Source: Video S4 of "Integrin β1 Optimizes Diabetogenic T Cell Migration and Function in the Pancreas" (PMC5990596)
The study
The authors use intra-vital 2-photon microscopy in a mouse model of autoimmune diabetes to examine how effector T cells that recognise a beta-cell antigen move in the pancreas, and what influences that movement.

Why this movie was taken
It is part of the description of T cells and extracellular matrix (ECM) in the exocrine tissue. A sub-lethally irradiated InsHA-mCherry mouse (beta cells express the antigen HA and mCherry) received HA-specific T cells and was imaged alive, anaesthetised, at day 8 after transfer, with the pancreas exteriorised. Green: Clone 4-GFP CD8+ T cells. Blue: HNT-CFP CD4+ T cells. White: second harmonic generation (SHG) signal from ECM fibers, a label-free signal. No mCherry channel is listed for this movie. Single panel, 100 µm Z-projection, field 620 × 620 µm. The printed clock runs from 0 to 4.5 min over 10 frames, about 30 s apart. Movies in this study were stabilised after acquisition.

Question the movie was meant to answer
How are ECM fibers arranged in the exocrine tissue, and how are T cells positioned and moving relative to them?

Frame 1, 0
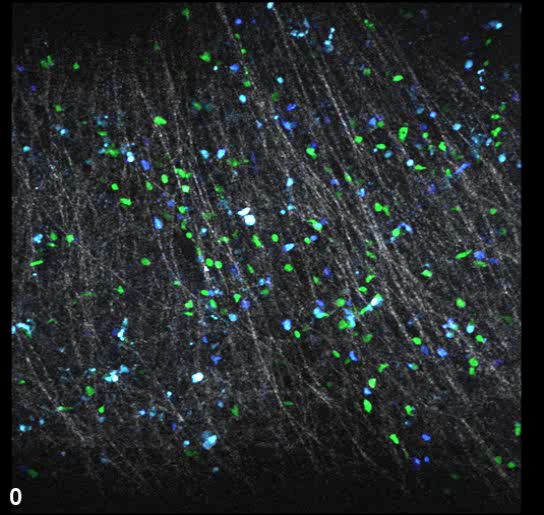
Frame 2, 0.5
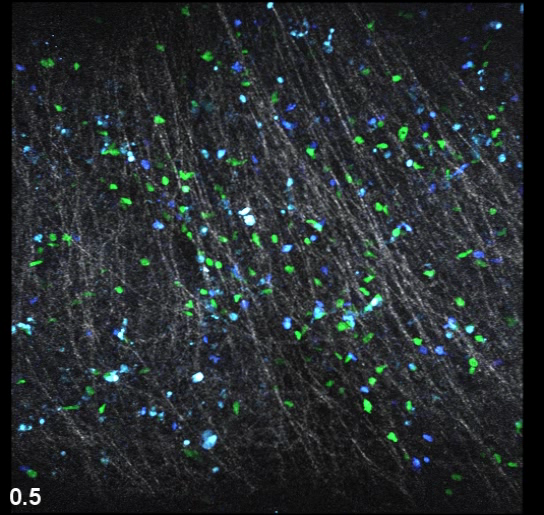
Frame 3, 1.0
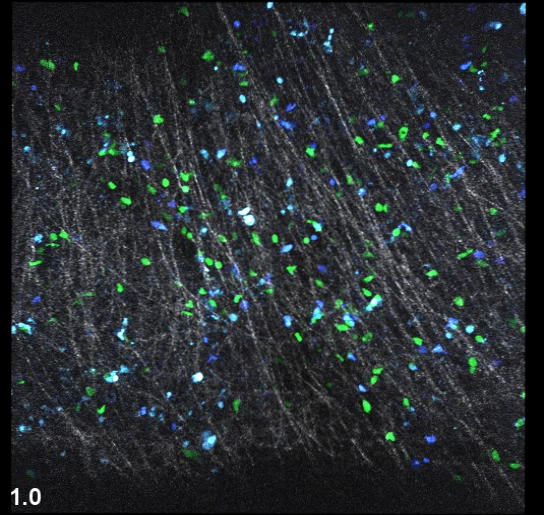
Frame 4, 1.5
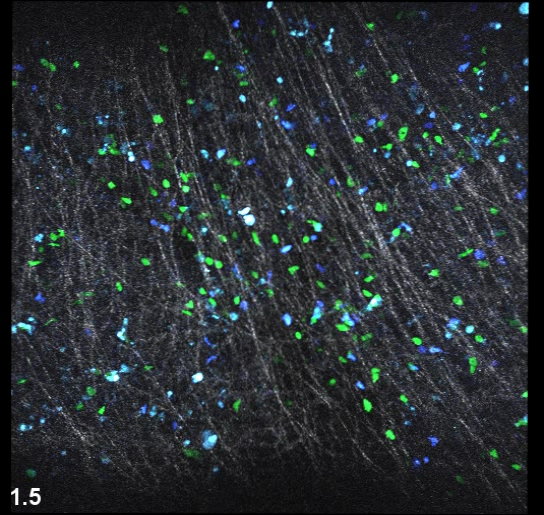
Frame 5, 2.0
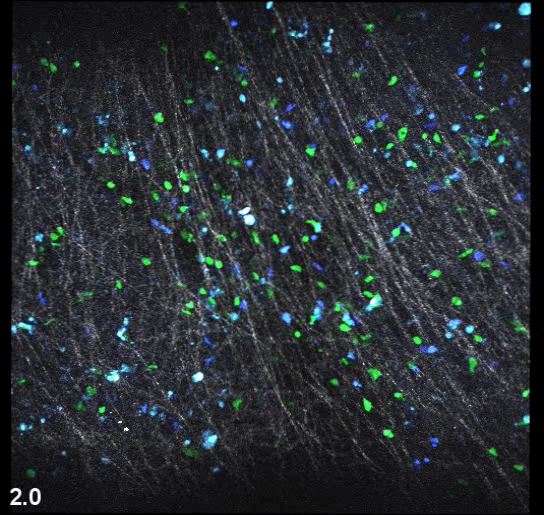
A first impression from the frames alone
CD8+ displacement is biased along collagen strands, but displaced CD4+ cells show no such bias. From the notes' tracks: 17-19 of about 30 CD8+ cells that moved more than 8 µm ended within 30° of the local strands, against about a third by chance. Only about 5-8 of 25 displaced CD4+ cells did. Established: collagen can guide T cells by adhesion or by open lanes. Inference: if lanes alone were enough, both cell types in the same tissue should follow them, so a real difference would point to cell-specific adhesion, speed or arrest. Numbers are small and come from one field.

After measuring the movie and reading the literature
No proven CD8-only following of collagen strands
In this short pancreas movie, CD8+ T cells lean only weakly along the collagen strands and do not differ reliably from CD4+ T cells, and in the paper's one other fiber movie both cell types travel along the fiber bundle.

Two limits come first. The direct test of the claim, CD8+ against CD4+ alignment, came out against it. And the test that would settle it, 3D distance from each cell to the fibers in several mice, cannot be run on a projection of one field.

The claim is that displaced CD8+ T cells follow collagen strands in the exocrine pancreas while displaced CD4+ cells do not. I tracked green and blue bodies and compared displacement with local strand direction from SHG. CD8+ cells lean along the strands: 21/42 within 30 degrees in one uncorrected setting (p=0.03 against one third), with 11/27 for CD4+. But the two never differ significantly in 24 variants (lowest Fisher p 0.12), and neither subset differs from chance after residual warp is removed. In 29 pairs matched for displacement, 12 CD8+ and 11 CD4+ cells align. After removing poor tracks by eye the counts are 10/21 and 5/17, p=0.36. Exchanging directions between cells gives the same alignment, so following of individual strands is not shown, though a common axis remains possible.

The movie has flaws that could distort the contrast. Near-static cyan bodies seem to move across the strands because of residual warp, and several blue tracks merge with cyan bodies. That these produced the reader's numbers is my inference.

Video S3, with a dense fiber bundle, shows that the measure can find alignment. Both subsets align: CD8+ 27/37, CD4+ 32/49, p=0.49. Near the bundle CD8+ is tighter (17/18 against 21/30, p=0.07), but this weakens with other linking or distance settings (p 0.07-0.67). This trend, and the higher CD8+ fraction in nearly every variant of the main movie, speak against my reading.

Figure 4B is a still of this movie and reports no angles; Figure 3D pools subsets. Figures 2F, 5C and S6B show no subset difference in exocrine velocity or in the response to integrin blockade, which gives no support to CD8-specific adhesion or CD4+ slowing. An earlier paper from the same group did find more CD4+ arrest. The nearest independent paper I opened shows CD4+ Th1 cells moving along SHG and fibronectin fibers in skin.

Conclusion, for these two movies only: a CD8-only bias is not established, and its mechanism is untested. Power was limited (61% if half the CD8+ cells were aligned), so a modest CD8+ advantage remains possible, at about 0.15.

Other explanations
1) A real but moderate CD8 advantage in guidance (about 0.17). For: consistent sign in S4; S3 within 25 um CD8 17/18 vs CD4 21/30, p=0.07. Against: that p moves to 0.21 with looser linking (16/19 vs 20/30) and 0.34 within 10 um (12/13 vs 12/16); all S3 tracks p=0.49; matched S4 pairs equal. 2) CD4 arrest at antigen-presenting cells randomises CD4 displacement (about 0.05 as the cause of a subset difference). For: same group reported more MHC class II-dependent CD4 arrest in exocrine tissue. Against: in this paper exocrine velocity does not differ between subsets (Figure 2F, ns) and CD4 MSD is the higher curve (Figures 2G, 5E); displaced cells here move similar distances; no antigen-presenting cells are labelled, so it is untested. 3) Strong CD8-specific adhesion (about 0.03). For: nothing direct. Against: beta1 and alphaV integrins are high on both subsets, and anti-beta1 and RGD slow both with no subset difference (Figures 5C, S6B). Separate question: no strand guidance of either subset in this field (about 0.4, compatible with the best explanation). For: corrected counts of both not different from one third, and shuffled directions do as well. Against: CD8 mostly above one third.

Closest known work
Nearest, opened: PMC5990596, the source: both subsets discussed as following ECM and vessels, partly through beta1 integrin; differs in having no subset comparison of fiber angle. PMC7393769 (opened, passages): Th1 CD4 cells migrate along SHG and fibronectin fibers in inflamed dermis; same guidance of CD4 cells, different tissue, no CD8 comparison in passages read. PMC5778106 (opened, passages): same model, CD4 slower and more arrested than CD8 in exocrine tissue (5 vs 7 um/min; arrest 59 vs 47%); no fiber angle in passages read. PMC8344977 (search abstract only): collagen organisation did not change T-cell migration orientation in human pancreatic cancer. What is left as new: nothing established; the subset contrast would be new only if it proved real.

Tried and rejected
Whole-frame drift: under 0.25 px per step, but a position-dependent warp remained and was corrected. Frames 1-8 only, because late frames lose field and are blocky: no difference. Purer-blue gate (hue >215): CD4 25-38%, still not significant. Coherence strata: counts too small. Low-displacement CD4 tracks look anti-strand in a check (6/35, p=0.048; 1/15, p=0.03); near-static cyan bodies do the same, so this is read as warp, not biology. First Video S3 pass found over 120 blue bodies per frame from background and was replaced by a background-subtracted pass. Video S3 is the positive control: the angle measure does detect alignment there. S3 distance and linking sweep: nothing reaches p<0.05.

